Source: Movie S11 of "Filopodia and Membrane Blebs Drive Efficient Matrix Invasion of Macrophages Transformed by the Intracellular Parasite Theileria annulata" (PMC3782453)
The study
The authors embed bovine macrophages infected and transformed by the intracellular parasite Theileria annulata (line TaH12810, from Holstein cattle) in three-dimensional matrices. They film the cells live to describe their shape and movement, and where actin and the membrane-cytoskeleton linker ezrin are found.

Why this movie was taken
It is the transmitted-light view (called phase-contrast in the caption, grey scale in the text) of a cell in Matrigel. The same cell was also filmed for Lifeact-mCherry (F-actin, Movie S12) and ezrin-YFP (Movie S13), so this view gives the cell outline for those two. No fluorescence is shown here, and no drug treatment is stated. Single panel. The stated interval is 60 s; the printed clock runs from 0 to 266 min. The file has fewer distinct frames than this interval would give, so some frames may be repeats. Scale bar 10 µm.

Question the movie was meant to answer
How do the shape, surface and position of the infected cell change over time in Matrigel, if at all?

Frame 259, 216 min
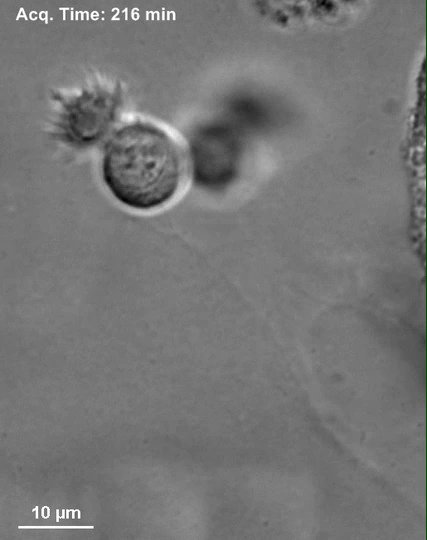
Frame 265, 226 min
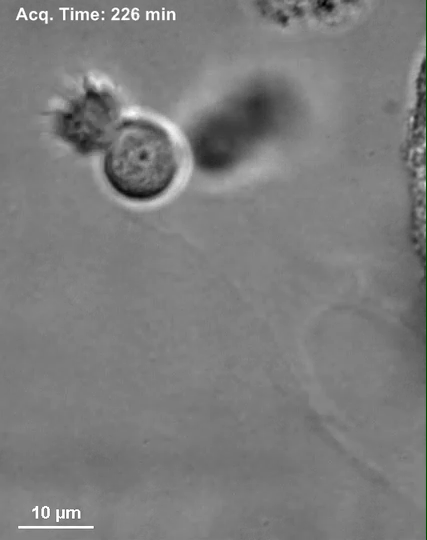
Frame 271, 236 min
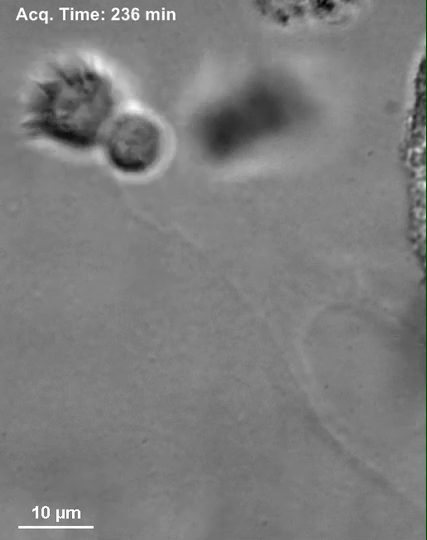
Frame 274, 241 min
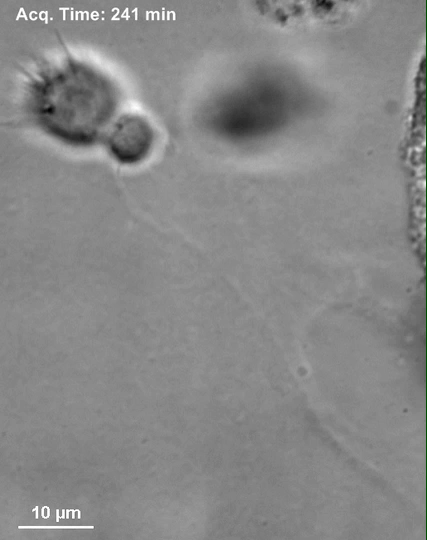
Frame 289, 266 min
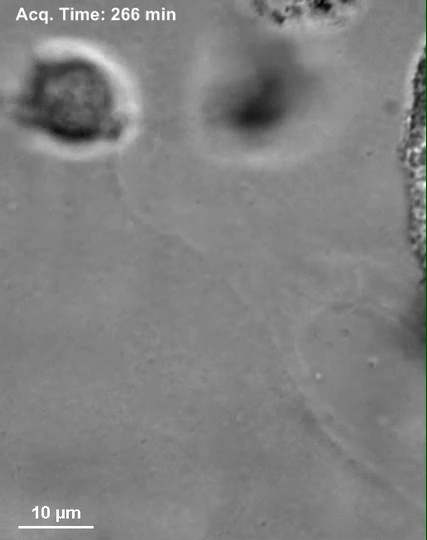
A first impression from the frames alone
The daughter empties its body through a nearly fixed neck, fast at first and then at a roughly proportional rate. The frames show the smooth rear shrink from about 10 to 7 to 5.5 to 2.5 µm across (226, 236, 241 and 266 min), while the lobe swells and the neck barely moves until the end. If the rear is spherical, it loses about 10% of its remaining volume per minute in each interval. That looks like near-exponential emptying, and it begins after at least 25 min of a stable lobe-and-body shape. This is inference: a contracting rear pushing fluid cytoplasm through a constriction would behave this way, and the abrupt start suggests a gate opening, perhaps nuclear passage or neck widening. The neck could be a gel constriction or a contractile ring made by the cell.

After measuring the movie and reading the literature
Cell rear empties through a neck into front
A parasite-transformed macrophage squeezes its round rear through a narrow neck into a spiky front lobe in about 30 minutes while its estimated volume stays roughly constant; the paper already describes this passage, and the near-exponential emptying curve is not the best fit in the two other cells measured.

Untested or negative first. No 3D volume, myosin or nuclear label, or ablation exists for this cell, so the driving force is inferred. The exponential curve is best in 1 of 3 cells, and barely; the nuclear gate is supported in 1, contradicted in 1 and undecided in 1.

A daughter macrophage, born at about 121 min in Matrigel, sits as a smooth rear joined by a neck to a spiky lobe. The draining of the rear is real. Frames come in triplets and the late clock steps by 5 min, leaving nine independent images. Fitted rear diameter falls from 10.0 to 7.2, 6.0 and 2.5 µm at 226, 236, 241 and 266 min. Treating both parts as near-spheres, the lobe grows from 272 to 761 µm³ by 256 min while the rear falls from 525 to 15 µm³, and the sum stays at 719-798 µm³. Rotation or defocus alone would not give that, though the cell does drift out of focus. The gel texture is still.

The earlier shape was not stable. From 196 to 226 min the lobe nearly doubled and the rear lost over a third of its volume. The fast phase is a rise from at most 3.4 to 8.6-16 %/min. Linear diameter fits 226-256 min almost as well as an exponential (rms 0.22 vs 0.19 µm).

Two other cells could be measured, and both empty through a neck. S14 is best fitted by linear diameter and S7 by constant flow. S14's volume balance is loose, ending about 24% high. S6 could not be scored.

The paper's own explanation fits best. Ezrin is bright on the shrinking rear and F-actin fills the lobe. In S14 a nucleus-like ring leaves the rear a few minutes before fast emptying; in S7 a ring is in the protrusion about half an hour before. Push and pull cannot be separated.

The source describes stagnation and rapid steps, the hourglass neck with F-actin ring, passage limited by the nucleus, and ROCK-dependent nuclear passage. Figs 2B and 5A picture the sequence and Fig 5F draws rear contraction driving contents forward; Fig S1 adds only other cells' stills. No volume or flow is plotted. PMC11338266 and PMC7480866 treat nuclear transit and rear squeezing quantitatively elsewhere.

Verdict: a correct observation of a process the paper already reports. The kinetic law is one cell's curve, not a finding.

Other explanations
1. Rear rotates or leaves focus instead of losing volume (0.05 as main cause): focus does drift after 231 min, but the lobe's matching gain argues against it. Rear volumes under about 50 µm³ remain weak.
2. Passive release when the neck widens (0.1): neck width by eye does not widen at 226-236 min; 5-min sampling and the failed neck fit cannot exclude a brief change.
3. Front pulling rather than rear pushing as a major contributor (0.3): the lobe grows before the fast phase and carries most F-actin. Needed test, rear or neck ablation, cannot be run. In the paper H-1152 leaves protrusions but blocks nuclear passage, favouring contractility without saying where it acts.
4. Exponential emptying as a general law (0.05): best fit in 1 of 3 cells, and there barely; rejected as best fit in S14 and S7.
5. Neck as gel pore versus cell-made ring: undecided; the paper shows pores in the matrix and an F-actin ring.
The probabilities are not exclusive: 3 can act together with rear contraction.

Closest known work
PMC3782453 (source, opened): nearest. Same process, same line, same explanation; lacks volume kinetics. What is left as new is only the volume curves of three cells.
PMC11338266 (opened at search terms): cancer cells in compliant hydrogel constrictions; nuclear transit dynamics, rounded actin-enriched rear cortex, combined pull/push model. Differs: engineered channels, mesenchymal cells, nucleus tracked rather than rear volume.
PMC7480866 (opened at search terms): simulation of 'rear-squeezing' through matrix with cytoplasmic flow; the passages read give no emptying curve.
PMC2987823 (opened at search terms): ROCK-dependent amoeboid motility of the same H7 macrophages in collagen and Matrigel; the passages read give no passage kinetics.
PMC4796365 (seen only as a search result): dendritic cell nuclei passing constrictions using Arp2/3; relevant to rival 3.

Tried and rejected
Exponential as a general law: best in S11 only; S14 rms 0.34 (exponential), 0.26 (linear diameter), 0.44 (linear area), 0.67 µm (constant flow); S7 rms 0.49, 0.34, 0.16, 0.12 in the same order. My own first wording that both S7 and S14 have nearly constant flow was wrong for S14, where constant flow fits worst. Stable 25-min plateau: rejected. Defocus or rotation as main cause: rejected in S11 by volume balance. Stage or gel drift: rejected. Neck diameter from intersecting ellipses: unstable (undefined, or 1-3 µm), not used. Ezrin ring radius as a second size measure: failed after 226 min because defocus moves the peak inward. S7 fit at 48 min: 34 of 71 inliers, not used. Integrated ezrin: not read as protein amount, because display scaling is unknown. Nuclear gate as general trigger: not upheld, S7 goes against it.

